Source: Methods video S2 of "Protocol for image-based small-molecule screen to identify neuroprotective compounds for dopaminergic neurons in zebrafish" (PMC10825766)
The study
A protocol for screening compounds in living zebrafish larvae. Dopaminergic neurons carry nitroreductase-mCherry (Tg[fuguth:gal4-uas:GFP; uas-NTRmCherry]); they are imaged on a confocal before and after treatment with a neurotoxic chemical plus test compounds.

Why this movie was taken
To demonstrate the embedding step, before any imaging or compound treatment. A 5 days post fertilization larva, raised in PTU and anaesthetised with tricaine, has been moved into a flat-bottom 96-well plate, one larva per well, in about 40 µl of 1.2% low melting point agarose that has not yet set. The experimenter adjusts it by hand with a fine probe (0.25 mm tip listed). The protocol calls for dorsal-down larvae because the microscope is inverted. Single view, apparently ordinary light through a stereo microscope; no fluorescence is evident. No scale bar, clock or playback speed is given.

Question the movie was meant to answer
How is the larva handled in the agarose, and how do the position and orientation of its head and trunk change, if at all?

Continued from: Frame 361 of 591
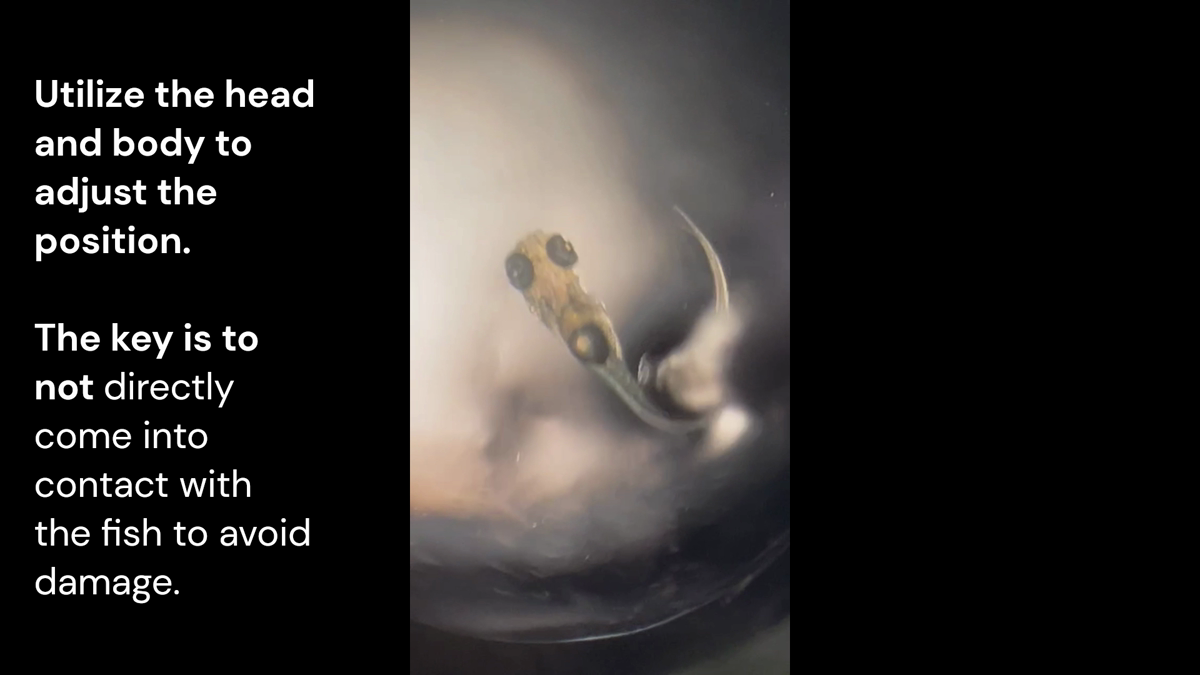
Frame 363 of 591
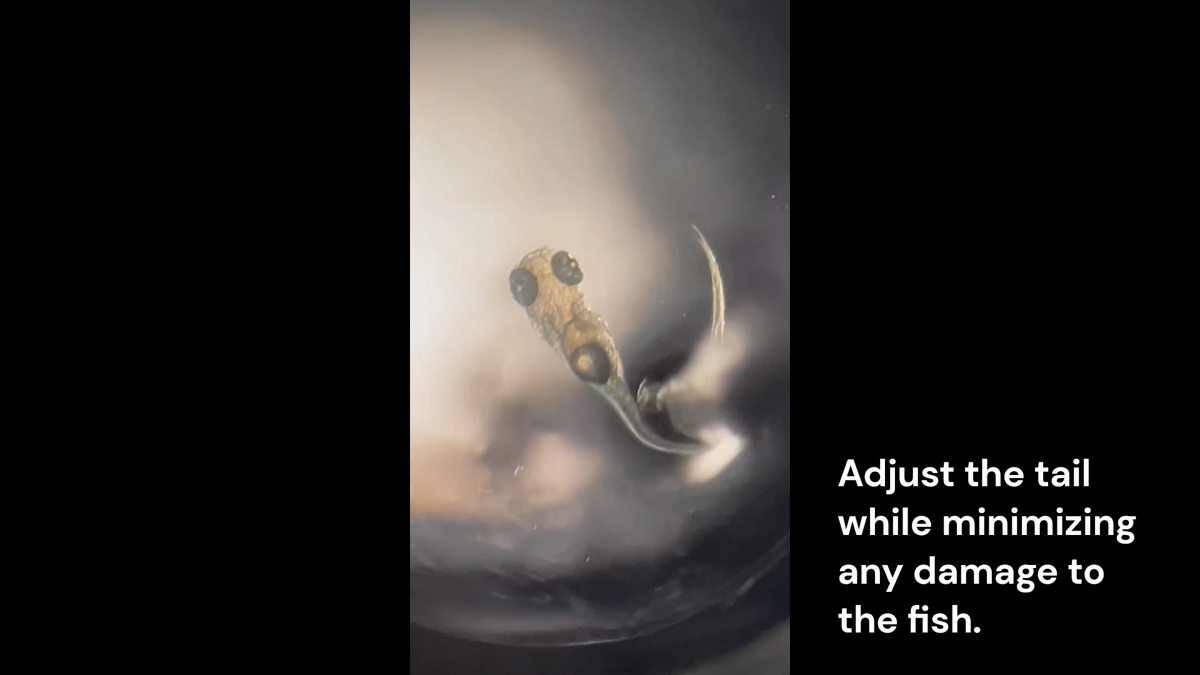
The limp larva is being drawn tailward as the probe works inside the tail's curve. Head, eyes and swim bladder all move back together by roughly half an eye's width, while the well rim and distant specks barely shift, so this is mostly the animal. The head-trunk axis hardly turns. Force applied near the tail is therefore probably transmitted along the body: the notochord bends easily but resists being stretched, so the front follows when the back is moved. Flow in the fluid agarose could also carry it.

The free end of the tail swings outward, away from the head, slightly opening the curve. It tracks the probe without a stroke or rebound, so passive bending still fits better than muscle contraction.

The new caption turns to the tail and to limiting damage; the thin fin fold there is probably vulnerable, but no injury can be judged behind the glare. The swim bladder keeps its place relative to the eyes, so roll has not changed.

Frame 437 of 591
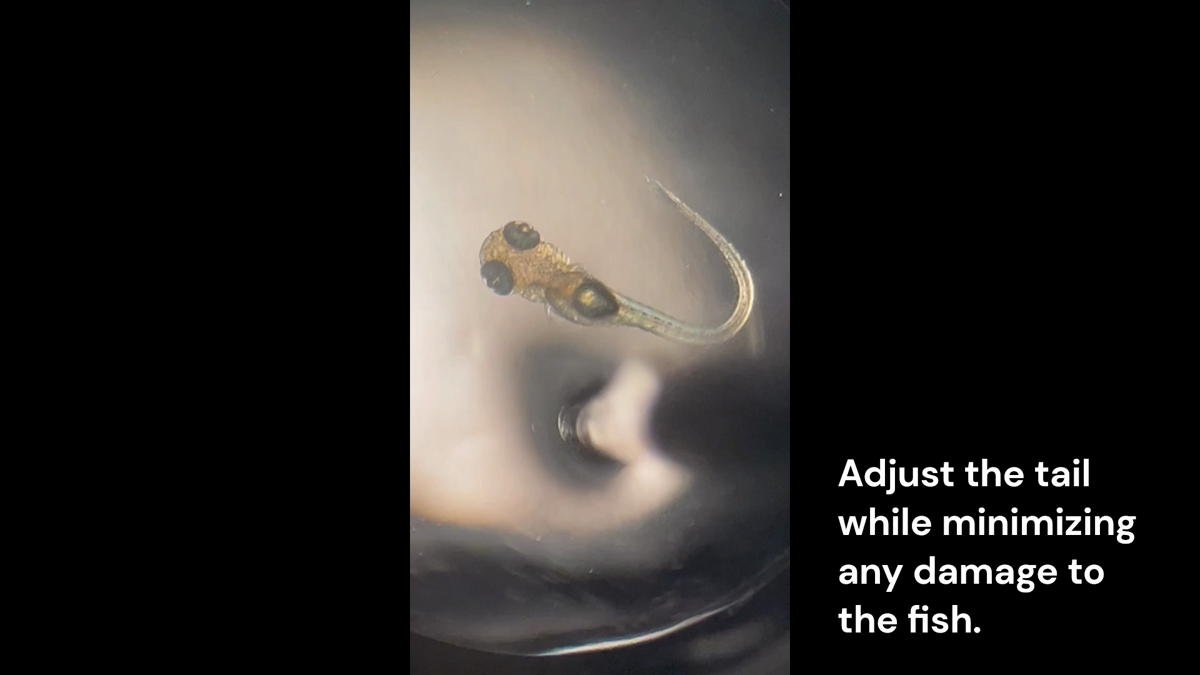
The limp larva is being turned back, with its head swinging away from the tail's side by a little under half a right angle, and its trunk rolls past level. The probe leaves the tail's hollow and works outside the curve: the head and trunk turn as it approaches, swing partly back as it recedes, then turn again when it returns. This repeated coupling fits passive loading through fluid agarose and a moving meniscus better than muscle contraction, and a visible gap separates the tip from the trunk, although the shaft hides contact near the tail.

During the first approach the trunk goes from roughly symmetrical to having its gut bulge toward the outside of the tail's curve, with the swim bladder toward the inner flank, and it stays that way. The eyes keep nearly the same spacing, so the trunk rolled more than the head and the body is probably twisted between them. The tail fin now tapers to a thin point, as if seen edge-on.

The sharp tail bend opens into a smooth curve once the probe leaves, probably through recoil of the pressurised notochord and its sheath, perhaps helped by flow; a curved resting shape remains possible. Dorsal down is still unconfirmed.

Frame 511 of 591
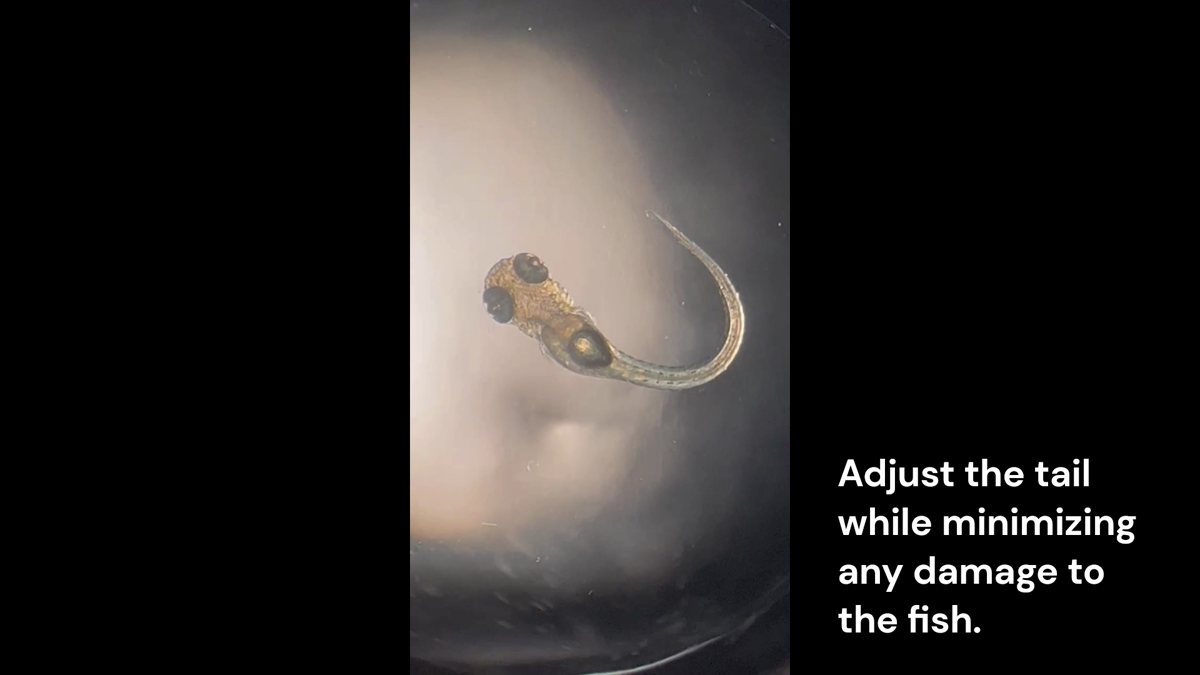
The limp larva settles into a smoother, more continuous curve as the probe withdraws. It first turns a little farther from the tail's side while the probe still presses nearby. Then, judged against the specks in the agarose, its head and tail tip hardly move while the trunk and front of the tail shift toward the departing probe, and the head-trunk axis swings back by roughly 20°, for a net turn of about a sixth of a right angle. The swing follows the withdrawal closely, and the pose then holds. Agarose drawn after the probe and elastic recoil of the notochord could both contribute; no flick suggests muscle contraction.

With the load gone, the tail neither straightens nor bends further. Viscous or thickening agarose could hold it, as could a curved resting shape. Yet the gut now bulges toward the outside of the curve, where before handling it bulged toward the inside, so the same-handed bend probably runs through a different plane of the body, which weakens the case for a fixed one. A faint mark persists near the probe's former site, perhaps a slowly levelling surface, so gelling may be beginning.

The eyes remain paired and the swim bladder lies near the head's midline, so no new roll is evident. Dorsal down remains unconfirmed.

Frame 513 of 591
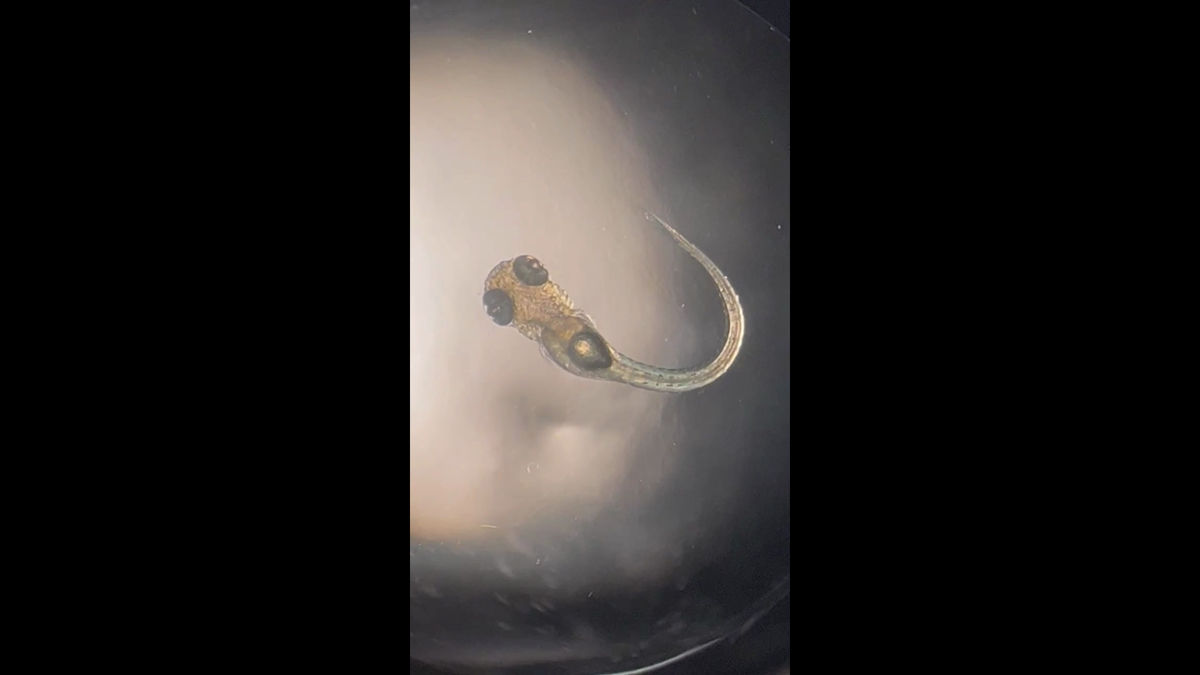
The larva did not visibly change. It holds the smooth curve left when the probe withdrew, with no tail flick and no further recoil, and any tiny displacement is about the size of the view's own wobble. The interval is too short to show whether the body has reached its resting shape or the agarose is gripping it. The faint mark near the probe's former site also persists, but over so few frames this adds nothing to the case for gelling.

The tail instruction disappears with the tail still strongly curved, so straightening it fully may not have been the aim. For the later confocal imaging, the pose of the head probably matters more, because the forebrain dopaminergic neurons lie there. The eyes remain paired and the swim bladder keeps its place behind them, so there is no new roll, but which surface faces down is still unconfirmed.

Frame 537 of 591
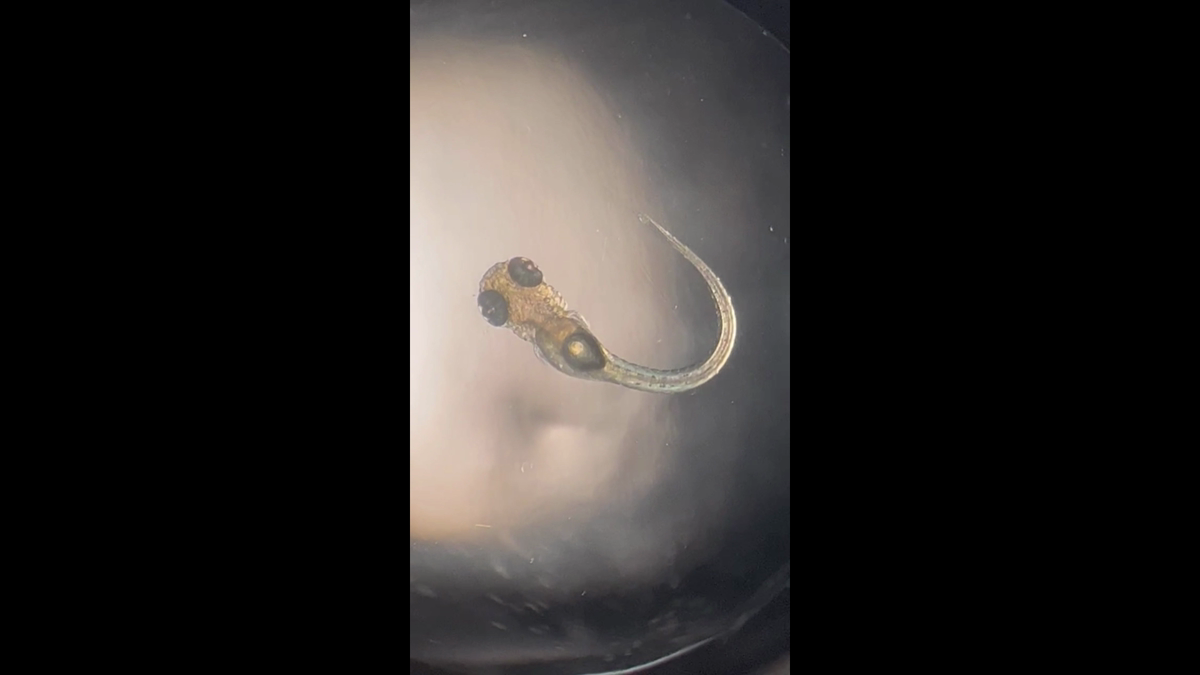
The larva did not visibly change. It keeps the same smooth tail curve and head-trunk angle, with no flick, drift or roll, and its slight displacement is largely shared by nearby specks and the well rim, so the view moved. This longer rest after the probe's withdrawal suggests that recoil of the notochord and flow in the agarose have largely died away, leaving the larva in mechanical balance. Its motor system also stays quiet after the handling, as expected if tricaine still blocks firing.

The faint mark near the probe's former site has still not levelled. That mildly favours thickening agarose, but it could be a fixed optical feature, and only a fresh push would show whether the gel now grips the body. The head's grainy texture may include xanthophores, pigment cells that PTU does not remove and that are common on the dorsal head. In so transparent an animal, this does not establish which surface faces down.

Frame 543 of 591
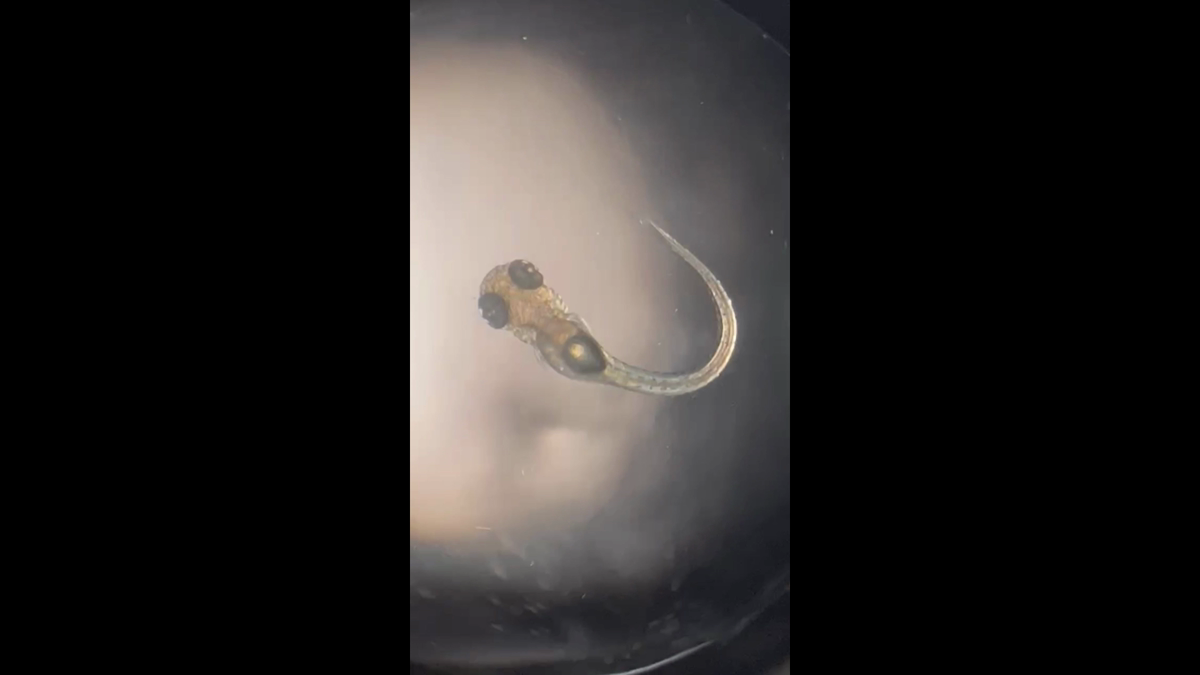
The larva did not visibly change. The scene dims briefly and recovers, but there is no tail flick, eye turn or trunk bend, and the slight displacement is shared by nearby specks, so the view moved. The tail tip looks shorter only because its thin, transparent fin loses contrast.

As with the earlier dimming, the lack of response fits tricaine blocking the path from retina to motor neurons. It remains weak evidence, because the light change is mild and may be a camera exposure adjustment. The absence of any reaction to stronger mechanical handling still says more about the anaesthesia.

The head's grainy texture softens as the image loses detail, so it is less reliable as a sign of xanthophores than my last note implied. The swim bladder keeps its place behind the paired eyes, so the larva has not rolled, and dorsal down is still unconfirmed.

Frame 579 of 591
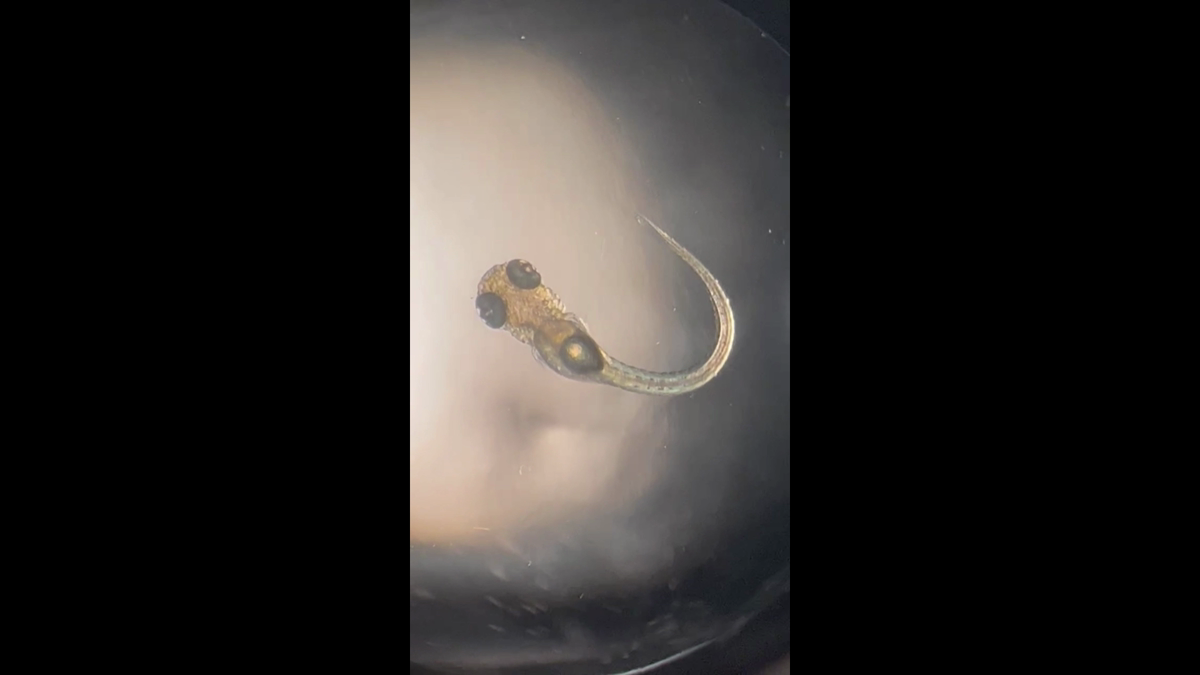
The larva did not visibly change. It keeps the same head-trunk angle and smooth tail curve, with no flick, drift or roll, and the remaining displacement is no larger than the view's wobble. The tail tip regains its length as soon as the brightness recovers, which supports the earlier reading that its thin fin had only lost contrast.

This further rest without the probe shows a stable pose, as expected if tricaine still silences the nerves that drive the muscle and recoil of the notochord has finished. Whether the agarose now grips the body is still untested, because a limp larva resting in viscous fluid would look the same.

The head's grain returns with sharper detail, so xanthophores are again plausible, though other skin texture could contribute. The handling has changed the heading and rolled the body: the eyes lie farther apart than before it, so the head is nearer level, while the gut has crossed from the inside to the outside of the tail's curve, so some trunk roll remains in the opposite sense. Dorsal down remains unconfirmed.

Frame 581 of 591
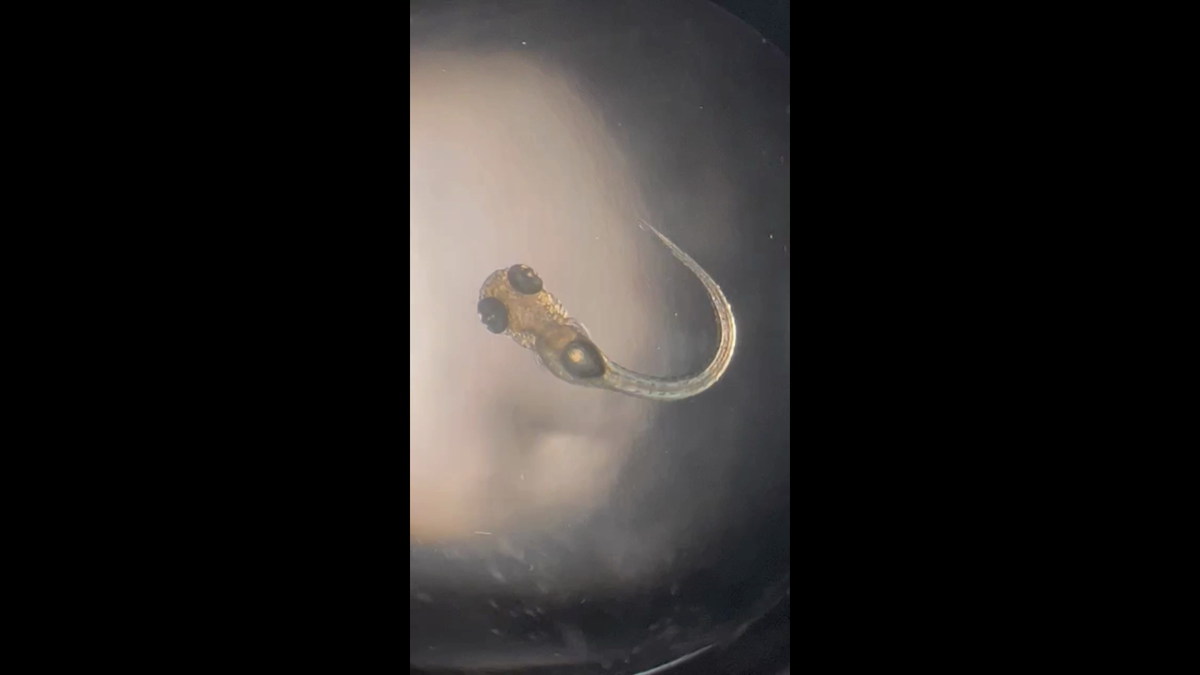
The larva did not visibly change. The small displacement of its body is shared by specks in the agarose, so the view moved, and the eyes, swim bladder and tail curve keep their relation to one another. A thin, clear flap beside the front of the trunk, probably a pectoral fin, also stays folded in place. Awake larvae move these fins during slow swimming (PMC3281131), so its stillness fits tricaine silencing the motor drive to the fins as well as the trunk, though an interval this short could simply fall between beats.

The background beside the trunk and tail darkens slightly without any response, which adds little to the earlier dimming episodes. The residual dark flecks along the front of the tail look like melanophores that retained some pigment despite PTU. Because zebrafish larvae carry melanophore stripes on both dorsal and ventral sides, these flecks do not reveal which surface faces down, and dorsal down remains unconfirmed.

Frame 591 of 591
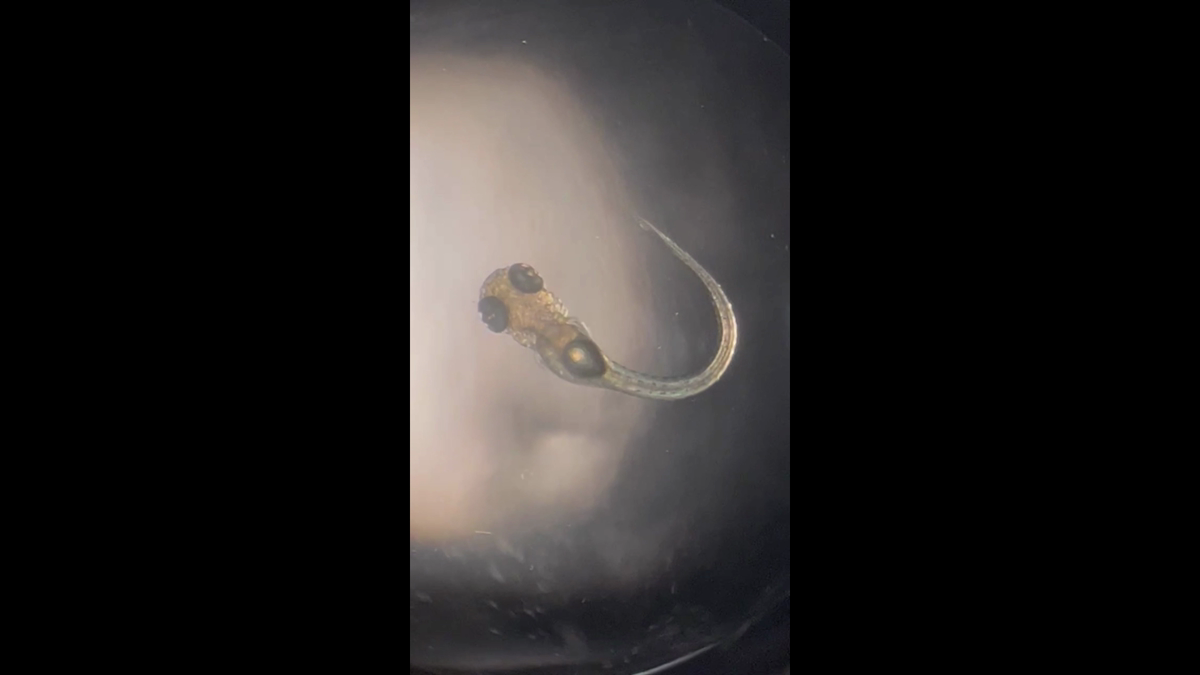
The larva did not visibly change. Its eyes, swim bladder and tail curve keep the same relation to one another, and no flick, fin beat or roll appears before the movie ends. The eyes look slightly paler, but the whole scene loses contrast with them, so this is not a change in their pigment.

Across the movie, the larva behaved as a limp, flexible body. Its head and trunk turned and rolled only while the probe worked nearby, the tail folded and then eased open, and no movement looked self-generated, as expected if tricaine silences the nerves that command muscle. The lasting results are a new heading, a head nearer level, a trunk rolled past its midline and a tail fin seen edge-on instead of broadside. The tail remains deeply curved. Whether the agarose has set remains untested, and dorsal down is unconfirmed. Survival and skin integrity cannot be judged either, because heartbeat and blood flow are not resolved and the dopaminergic neurons are not visible.

